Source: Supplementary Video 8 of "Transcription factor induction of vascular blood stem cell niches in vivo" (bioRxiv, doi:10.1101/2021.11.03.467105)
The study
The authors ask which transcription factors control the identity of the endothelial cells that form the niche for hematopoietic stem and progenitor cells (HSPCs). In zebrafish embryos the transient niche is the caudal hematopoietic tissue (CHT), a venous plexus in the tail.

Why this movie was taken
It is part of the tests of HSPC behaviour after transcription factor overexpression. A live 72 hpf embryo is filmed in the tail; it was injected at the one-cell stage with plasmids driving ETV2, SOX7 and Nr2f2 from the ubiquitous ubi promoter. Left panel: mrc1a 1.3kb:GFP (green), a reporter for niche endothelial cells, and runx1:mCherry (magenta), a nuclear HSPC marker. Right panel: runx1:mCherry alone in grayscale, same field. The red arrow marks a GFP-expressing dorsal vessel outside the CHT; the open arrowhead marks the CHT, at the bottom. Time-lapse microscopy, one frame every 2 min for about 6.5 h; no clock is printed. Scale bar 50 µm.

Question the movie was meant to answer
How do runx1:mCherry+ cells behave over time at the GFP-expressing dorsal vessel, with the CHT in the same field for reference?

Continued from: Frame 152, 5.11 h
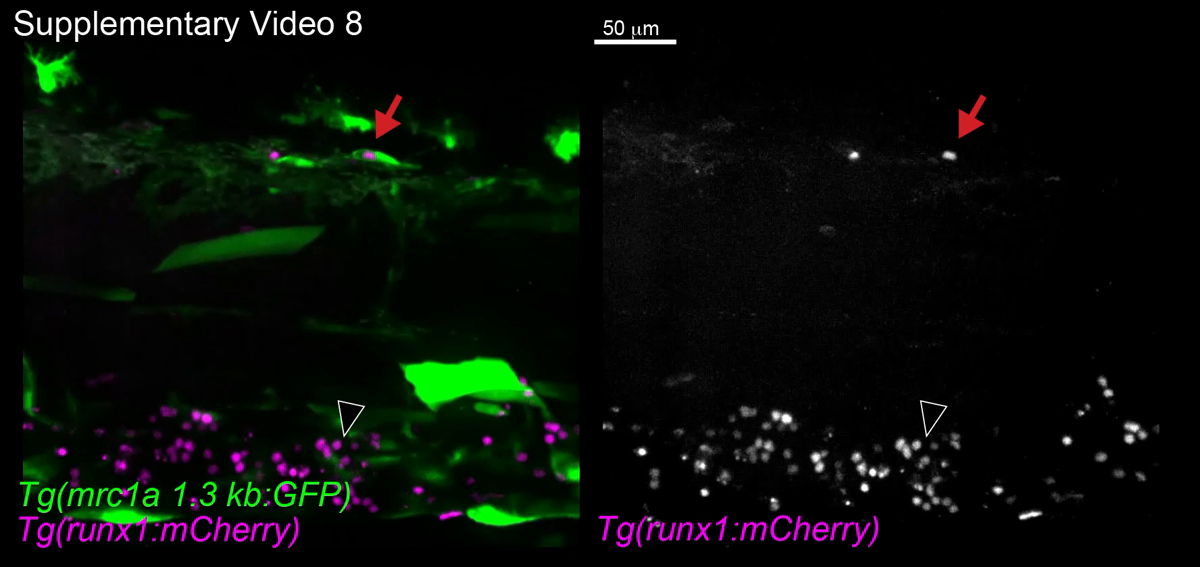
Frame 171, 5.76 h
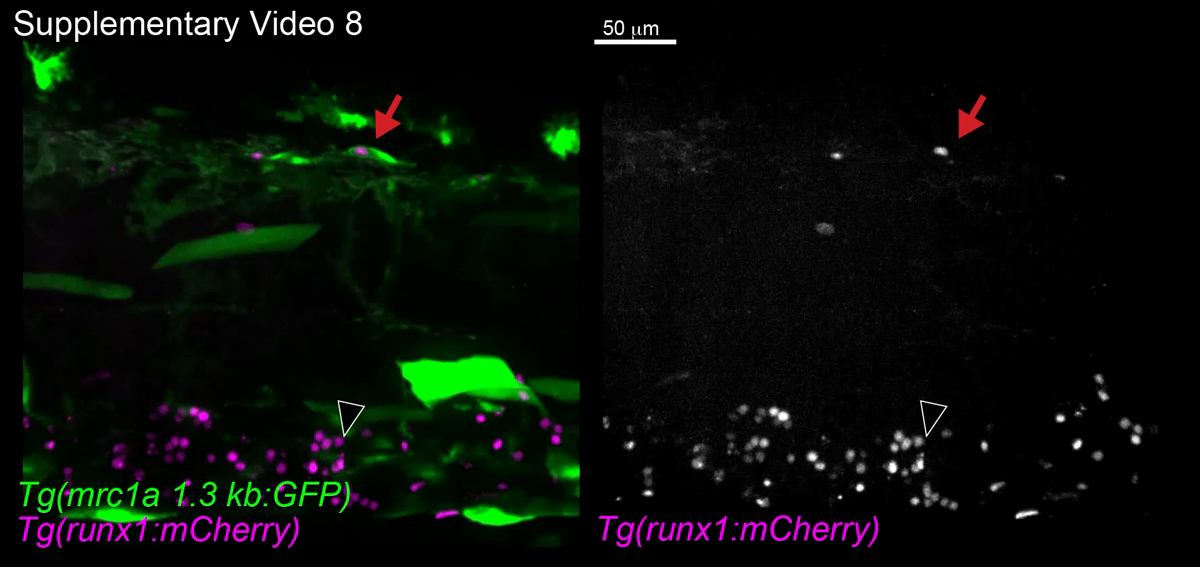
The dorsal vessel still holds both HSPCs, now for about 5.8 h (the round one) and 4.7 h (the one at the arrow), but the round cell has loosened its position. After staying still through 5.55 h, its runx1:mCherry+ nucleus flattens and slides along the vessel, away from the arrow, by about 7 µm relative to its GFP+ neighbours. Most of the step comes by 5.69 h, before the tail itself drifts about 3 µm the same way, so crawling along the endothelium is likely. This mobility argues against a cell simply wedged in place. The arrow cell moves about as much as the tissue around it. Neither divides.

In the CHT, HSPCs crowd beneath the arrowhead among GFP+ endothelium between 5.21 and 5.42 h, then partly disperse, so this local gathering is temporary. Beneath the large GFP+ fibre, an HSPC moves about 10 µm dorsally in 13 minutes, probably crawling, then slows near the small GFP+ cell. That GFP+ cell, still carrying mCherry+ fragments, draws out into a thin tail by 5.45 h and has a separate piece beside it by 5.76 h. Retraction and breakage are known in Etv2-expressing muscle fibres, which change shape and sometimes die (PMC3708712), but this cell's origin isn't labelled. The pair at the fibre's end remains together.

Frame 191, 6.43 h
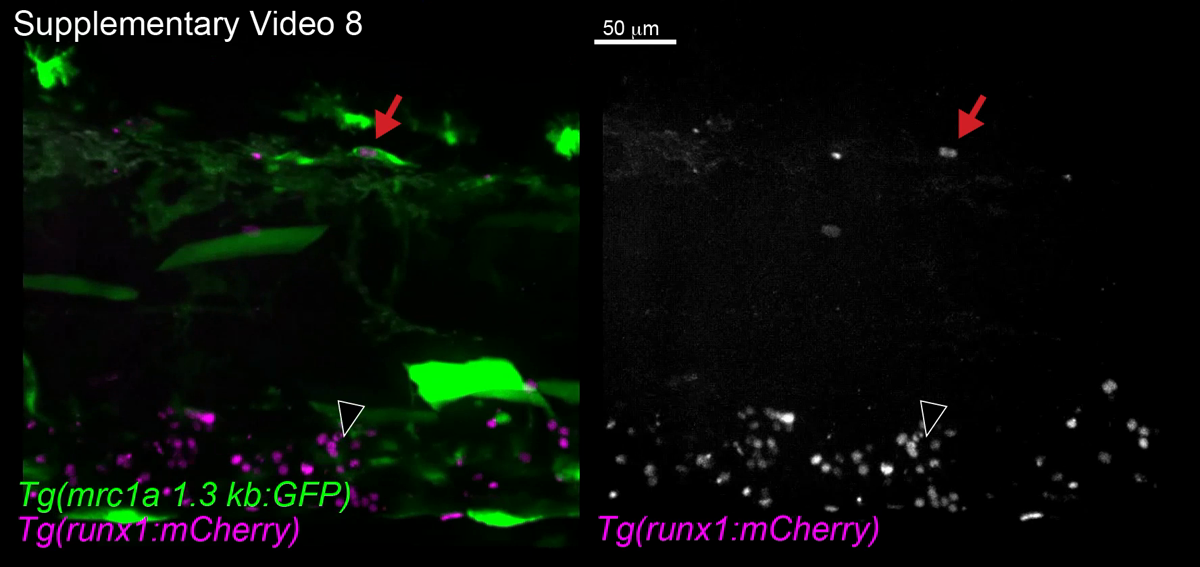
The HSPC at the arrow may be dividing in place after about 5.4 h at the dorsal vessel. Its runx1:mCherry+ nucleus stays compact and bright through 6.13 h, turns abruptly broader and dimmer at 6.16 h, and resolves into two touching lobes by 6.43 h. Nuclear mCherry spreading out as the nuclear envelope breaks down, then gathering in two daughter nuclei, would produce this sequence over about 16 minutes. A lobed nucleus, an overlapping second cell or a change in depth could look similar, and two separated nuclei are not yet seen. The GFP+ outline around the cell is unchanged as it broadens, so a focus shift is less likely and it probably remains in its endothelial pocket.

The round HSPC reaches about 6.4 h of retention and stays near its new position, so its earlier shift was a short step rather than a departure.

In the CHT, the pair at the large fibre's end overlaps at 5.99 h, separates into two nuclei by 6.06 h and overlaps again at 6.43 h, probably repeated close contact. Beneath the fibre, the small GFP+ cell breaks into several pieces by 5.92 h and its main part rounds up by 6.43 h, with an HSPC and mCherry+ fragments against it. Death of that cell is likely, though contraction with shedding is possible. The plexus remains densely stocked.

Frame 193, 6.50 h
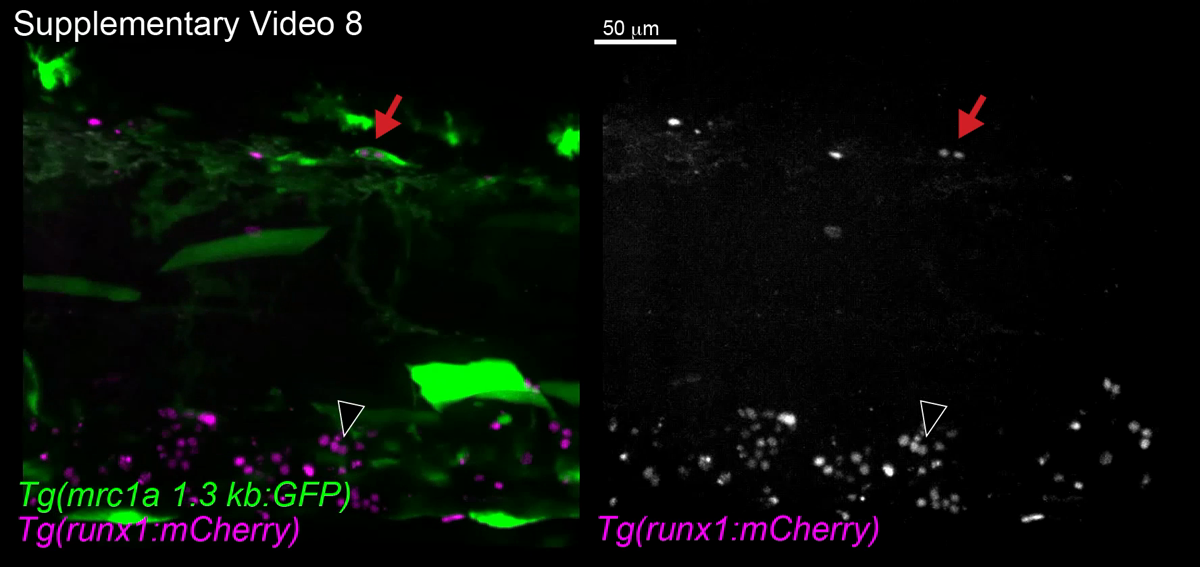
The HSPC at the arrow has very probably divided inside the dorsal vessel. Its two touching lobes pull apart into two compact runx1:mCherry+ nuclei by 6.47 h, and at 6.50 h they lie about 9 µm apart, centre to centre, within the same GFP+ outline. Each is clearly smaller than the mother nucleus was. Together with the earlier broadening and dimming, this sequence fits mitosis better than a lobed nucleus or a chance overlap, although cytokinesis can't be seen with a nuclear marker. The mother had been held there for about 5.4 h, so this site supports proliferation as well as retention, two behaviours of the normal CHT. Whether the daughters stay is unknown.

A bright, elongated runx1:mCherry+ nucleus appears by 6.47 h about 100 µm from the round HSPC, on the side away from the arrow, and keeps its place at 6.50 h. It lies at the dorsal edge of a dim GFP+ meshwork rather than on a bright GFP+ vessel cell. Arrival by blood is likely, but two frames can't show lodging. The round HSPC remains, now at about 6.5 h.

In the CHT, the pair at the large fibre's end resolves into two nuclei again, consistent with close contact rather than fusion or loss.

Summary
HSPCs normally leave the blood, lodge against venous endothelium in the CHT, and can divide there. In this embryo, mrc1a:GFP+ cells also line a dorsal vessel, and a few HSPCs behave similarly beside them. The CHT stays densely stocked throughout, with anchored cells among neighbours that crawl, pause and regroup, and one nucleus there becomes two between 1.35 and 1.73 h.

At the dorsal vessel, one round HSPC is present from 0 h and remains for all 6.5 h, taking a short step of about 7 µm after 5.55 h. A second, smaller one farther along moves about 14 µm early, is retained for about 2 h, then breaks into unequal pieces between 2.03 and 2.17 h, probably by dying. A third appears at the arrow at 1.05 h, probably from blood. It shuttles 8-14 µm along one GFP+ cell, quiets from about 3.1 h in what looks like a GFP+ pocket, and very probably divides at 6.16-6.50 h. Another HSPC appears at 6.47 h about 100 µm beyond the round one, away from bright GFP+ vessel cells.

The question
Runx1:mCherry+ cells lodge at the GFP+ dorsal vessel, stay for hours with small movements, and at least one very probably divides there. The movie answers this clearly for retention: compare 2.67, 5.11 and 6.50 h at the arrow, and 0.00 through 6.50 h for the round cell. Division rests on 6.16-6.50 h, where one nucleus broadens, dims and becomes two smaller ones. It answers only partly whether the vessel is a working niche. Only a few cells lodge, one is lost, and adhesion isn't separated from confinement. A GFP+ outline surrounds the arrow cell from about 4.3 h, but true endothelial cuddling can't be shown without depth. With no control embryo or label for the injected factors, it can't show that ETV2, SOX7 and Nr2f2 caused the behaviour.

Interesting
First, the arrow HSPC shuttles for roughly two hours, then settles for about three before dividing. Settling could reflect maturing adhesion or endothelial remodelling around it. In the normal CHT most HSPC divisions follow macrophage contact within 30 minutes (PMC9524573), so an unseen macrophage could also be the trigger. The sequence is clear, but any link to division is speculative. Membrane-labelled endothelium, a macrophage reporter, a cell-cycle reporter and integrin blockade would test it.

Second, the far HSPC's stepwise fragmentation and fading suggest death and clearance, so this site may retain cells without reliably supporting survival. It was small from the start, so it may already have been failing. I am fairly confident of fragmentation, less of its cause. Macrophages also engulf and destroy HSPCs in the normal CHT (PMC9524573), so a loss need not mean a poor niche. A macrophage reporter, a live caspase sensor and survival counts against the CHT would help.

Third, mrc1a:GFP marks probable muscle fibres, a large oval mCherry+ nucleus overlies one (0.54 h), and a small GFP+ cell under the large fibre thins, breaks up and rounds between 5.1 and 6.4 h. Etv2 alone can turn zebrafish fast muscle into endothelium, with fibres retracting and some dying (PMC3708712), so conversion in progress or failed conversion is plausible; reporter leakiness is the alternative. Uninjected siblings, a tagged factor and muscle and endothelial markers would separate these.

